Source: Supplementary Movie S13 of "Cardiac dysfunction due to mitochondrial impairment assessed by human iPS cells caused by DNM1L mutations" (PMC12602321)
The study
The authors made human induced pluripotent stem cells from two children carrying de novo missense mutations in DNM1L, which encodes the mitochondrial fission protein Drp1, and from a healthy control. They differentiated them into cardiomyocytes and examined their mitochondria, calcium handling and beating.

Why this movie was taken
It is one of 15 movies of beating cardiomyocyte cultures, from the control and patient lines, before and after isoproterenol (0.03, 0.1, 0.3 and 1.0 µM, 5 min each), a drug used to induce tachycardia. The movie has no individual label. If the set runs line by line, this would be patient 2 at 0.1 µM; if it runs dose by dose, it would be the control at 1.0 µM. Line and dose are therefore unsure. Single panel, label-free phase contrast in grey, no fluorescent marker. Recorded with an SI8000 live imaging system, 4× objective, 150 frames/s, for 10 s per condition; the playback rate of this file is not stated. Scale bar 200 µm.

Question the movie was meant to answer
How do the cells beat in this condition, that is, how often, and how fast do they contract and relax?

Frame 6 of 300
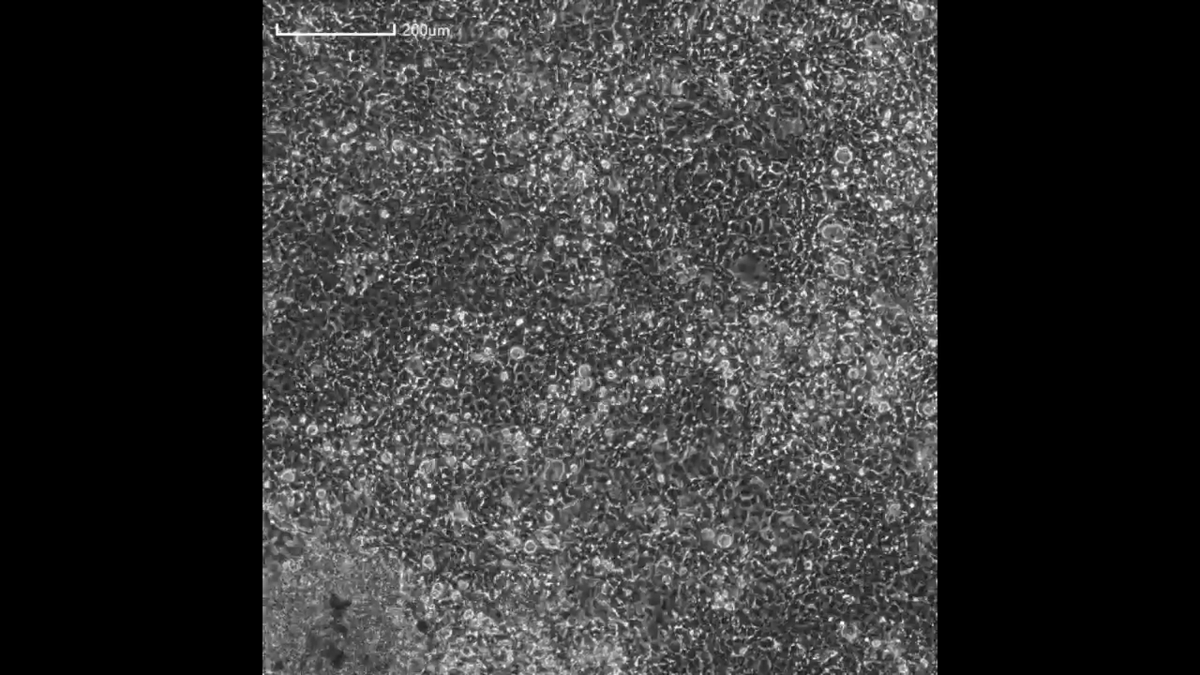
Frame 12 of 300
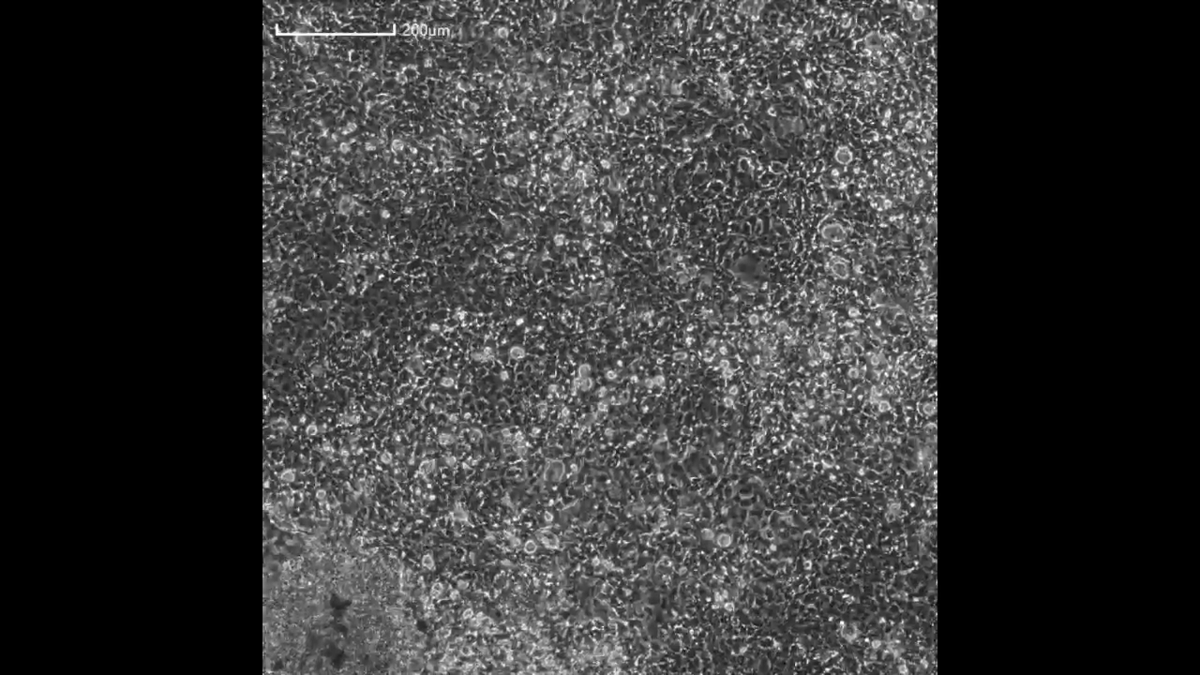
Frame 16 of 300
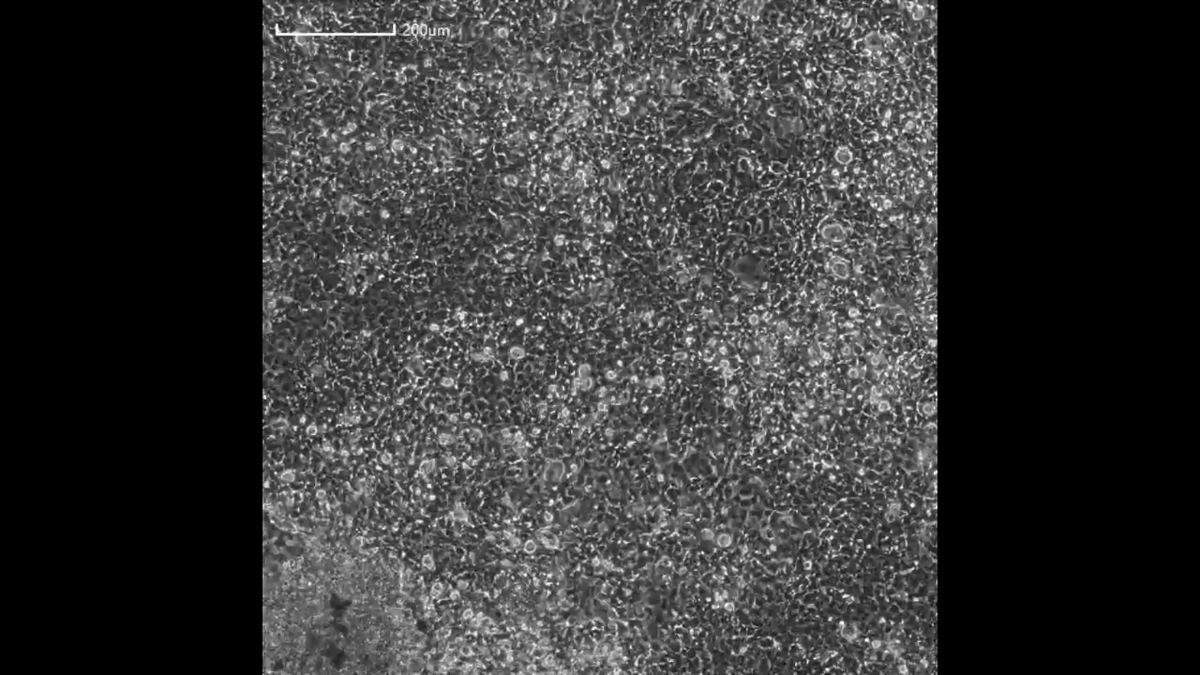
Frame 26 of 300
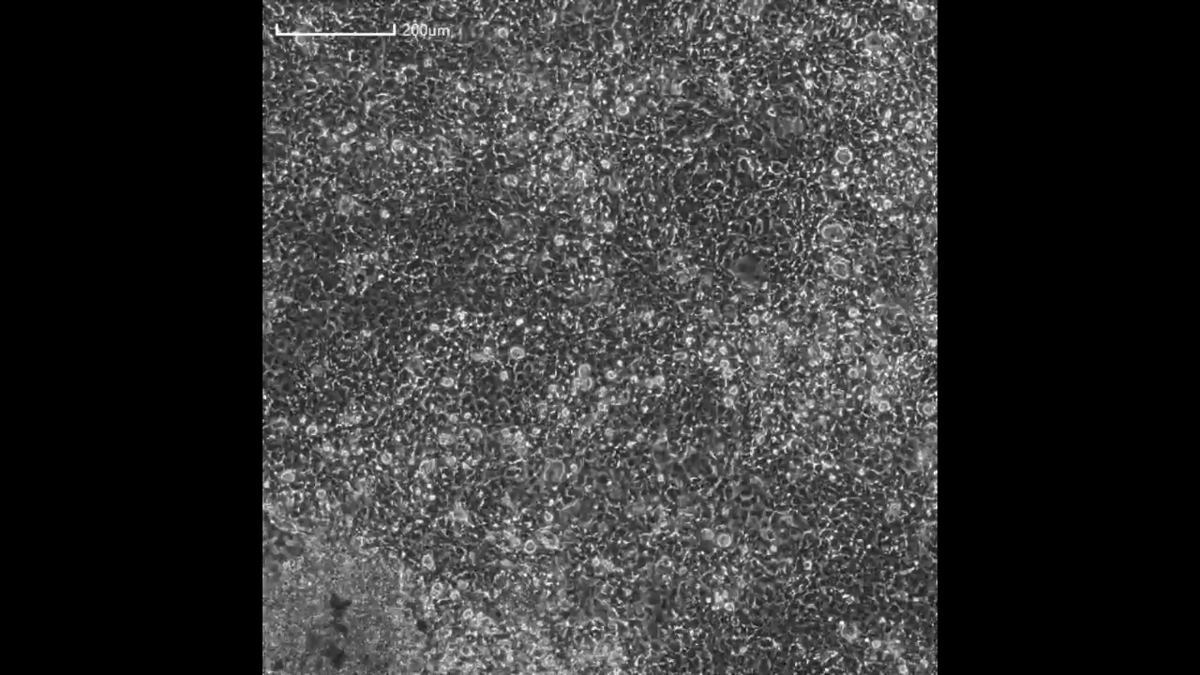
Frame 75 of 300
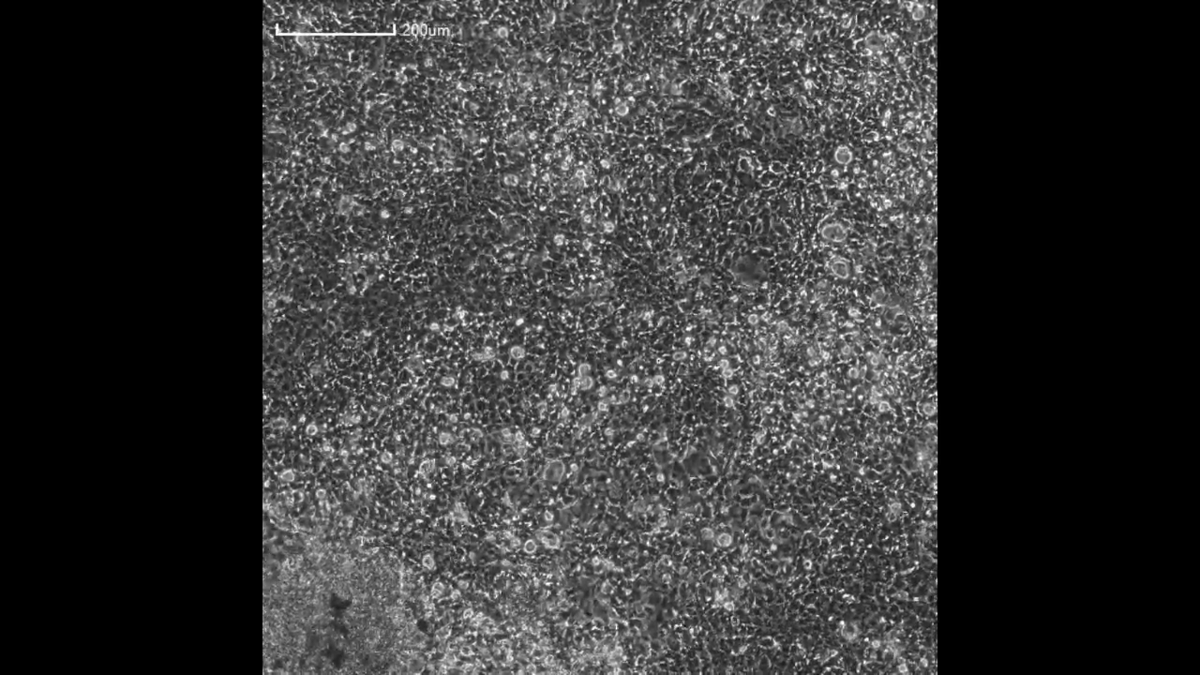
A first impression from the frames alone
Displacement reverses within each beat: cells pass their resting position before they relax. Seen (earlier tracking notes): cells shift one way at onset. Over the roughly 8 displaced frames the direction turns, and many cells end on the opposite side of rest before recoil, along nearly the same path each beat. A sheet in which every region shortens and relaxes together should go out and back along one line. Inference: some regions contract or release earlier, so those still tense stretch them, and part of the contractile work goes into neighbours. The earlier comparison found this in the rest of this culture's set, including its probable untreated recording, but hardly at all in the probable control, so isoproterenol is unlikely to be the main cause. Patchy maturity, attachment, calcium removal or local energy supply could each cause it. A link to Drp1 is only a hypothesis, because one patch of one culture is shown.

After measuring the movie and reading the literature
Heart cells get pulled backwards during each beat
In this sheet of lab-grown heart cells, more than half of the small areas move one way at the start of each beat and cross to the other side of their resting position before relaxing, probably because neighbouring areas pull on each other at slightly different times.

Two tests that would settle cause cannot be run here: strain maps at the original 150 frames/s with calcium or traction, and many sheets per line with a corrected line.

What is seen is clear. A heart cell sheet contracting in unison should move out and back along one path. I tracked small areas over ten beats with a method that recovered a known distortion to about 0.01 pixel. In 62% of moving areas the tissue crossed rest and travelled at least a quarter as far on the other side; half-sets of beats agreed. At a stricter threshold of one half, the share is 36%. Removing whole-field shift left 50%, and removing uniform deformation left 52%, so a moving dish is not the explanation. In 39% of areas strain changes sign within the beat. The field as a whole does not turn opposite; early and late patterns are nearly unrelated (cosine -0.12).

The same sheet shows it in five of five recordings, 40% to 62%, including the probable untreated one, although there removing the shift cuts 40% to 25%. A probable patient 1 recording at 0.3 µM shows 39%, but that line's untreated recording only 12%, like the probable control at 1.0 µM (14%); the untreated control shows 0%. Beat rates at 30 frames/s match the paper's patient 2 series.

Late in the beat the pattern is nearly the same in every recording of this sheet (0.75-0.93), as fixed stronger or longer-contracting patches would produce by stretching neighbours. Early, the common direction differs in two of five recordings. It tends to point to the side that starts first, but only five of eight movies exceed two standard errors, the lags of a few milliseconds are below frame resolution and partly circular, and one minor axis disagrees. I hold an activation-wave contribution as possible, not shown.

The source paper reports only rate and maximum speeds, and its waveforms are scalar speed without direction. The phenomenon is known: stem-cell cardiomyocyte monolayers on rigid surfaces show multiphasic local motion despite uniform action potentials, modelled as stronger cells stretching weaker ones. Direction is known to depend on pacing site.

So the observation is confirmed and its general mechanical reading has good precedent. New here is only the occurrence in a DNM1L patient sheet. Six of seven patient-line recordings against none of two control recordings exceed 39%, but five of the six are one sheet. Ordinary variation between sheets explains that equally well or better, and any link to Drp1 is untested.

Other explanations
Rigid sheet, dish or stage shift (0.03 as sole cause). For: the median itself reverses, and in S11 removing it cuts the fraction from 0.40 to 0.25. Against: 50-52% remains in S13.

Codec or tracking artefact (0.03). For: stepwise updates, odd first second. Against: split halves agree, synthetic recovery is accurate, the same method gives 0.00 in S1.

Weak contraction only making a normal tug look large (0.2 as a contributor). For: main excursion 0.59 px in S13, 1.88 px in S1. Against: the absolute reverse excursion is larger too (0.21 px against 0.00 in S1 and 0.03 in S5), and S9 moves strongly (1.58 px) yet reverses by 0.27 px.

Isoproterenol as sole cause (0.1). For: 0.40 in S11 rises to 0.55-0.62 at 0.1-1.0 µM; the probable patient 1 recordings are 0.12 untreated and 0.39 at 0.3 µM; control 0.00 to 0.14. Against: already present in S11. A contribution, or an effect of the faster rate, is possible.

Ordinary variation between sheets in attachment, density and thickness (0.5 as the reason the sheets differ). For: very few sheets, visibly different texture, known in healthy lines. Against: no direct test.

Drp1 or energy-dependent delayed calcium removal (0.12). For: found in recordings of both patient lines, and the paper reports slow calcium decay. Against: S6, a patient recording, is as low as the control at 1.0 µM; no gene-corrected line.

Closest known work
Nearest: PMC9299844 (opened, passages). hiPSC-cardiomyocyte monolayers on glass or plastic show multiphasic local contraction despite identical action potentials; absent on hydrogel and almost gone after detachment; isoprenaline does not change the profile; a model has stronger cells shortening while neighbours stretch, with phasic reversals. Same: multiphasic local motion, constant from beat to beat, on a rigid surface. Differs: no disease line in the passages read; peaks in local motion traces rather than signed vectors.
PMC7511828 (opened, passages): same SI8000 system at 150 Hz; direction of contraction and relaxation depends on pacing site, a central region may be passively stretched, conduction 0.19-0.23 m/s. Differs: paced sheets, no patient line in the passages read.
PMC5583397 (opened, passages): separates contractile centres from passive elastic deformation by flow convergence and resolves contractile waves. Differs: method paper.
Left as new: only the occurrence in a DNM1L patient sheet, and the comparison in 9 recordings. The mechanism is not new.

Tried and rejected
- Rigid and affine motion as full cause: rejected.
- Small amplitude alone: not sufficient.
- Local delays at 30 frames/s: below frame resolution and partly circular; suggestive only, 5 of 8 beyond 2 SEM, one minor axis with the wrong sign.
- 'Early direction varies with dose': narrowed to 2 of 5 recordings.
- 'Whole field turns opposite': not supported; early and late fields are nearly unrelated (cosine -0.12 in S13, -0.33 to +0.01 in the rest of this sheet's set).
- Strain as proof of active shortening: not claimed, since tethered passive sheets show divergent halos.
- S5 first pass had high scatter; outlier beats dropped (15 to 12), 0.13 to 0.14.
- S11 strain is noisy (split-half SD 0.16%, 3 beats).
- No search for regional discord in DNM1L or mitochondrial disease, so its absence from print is not established.

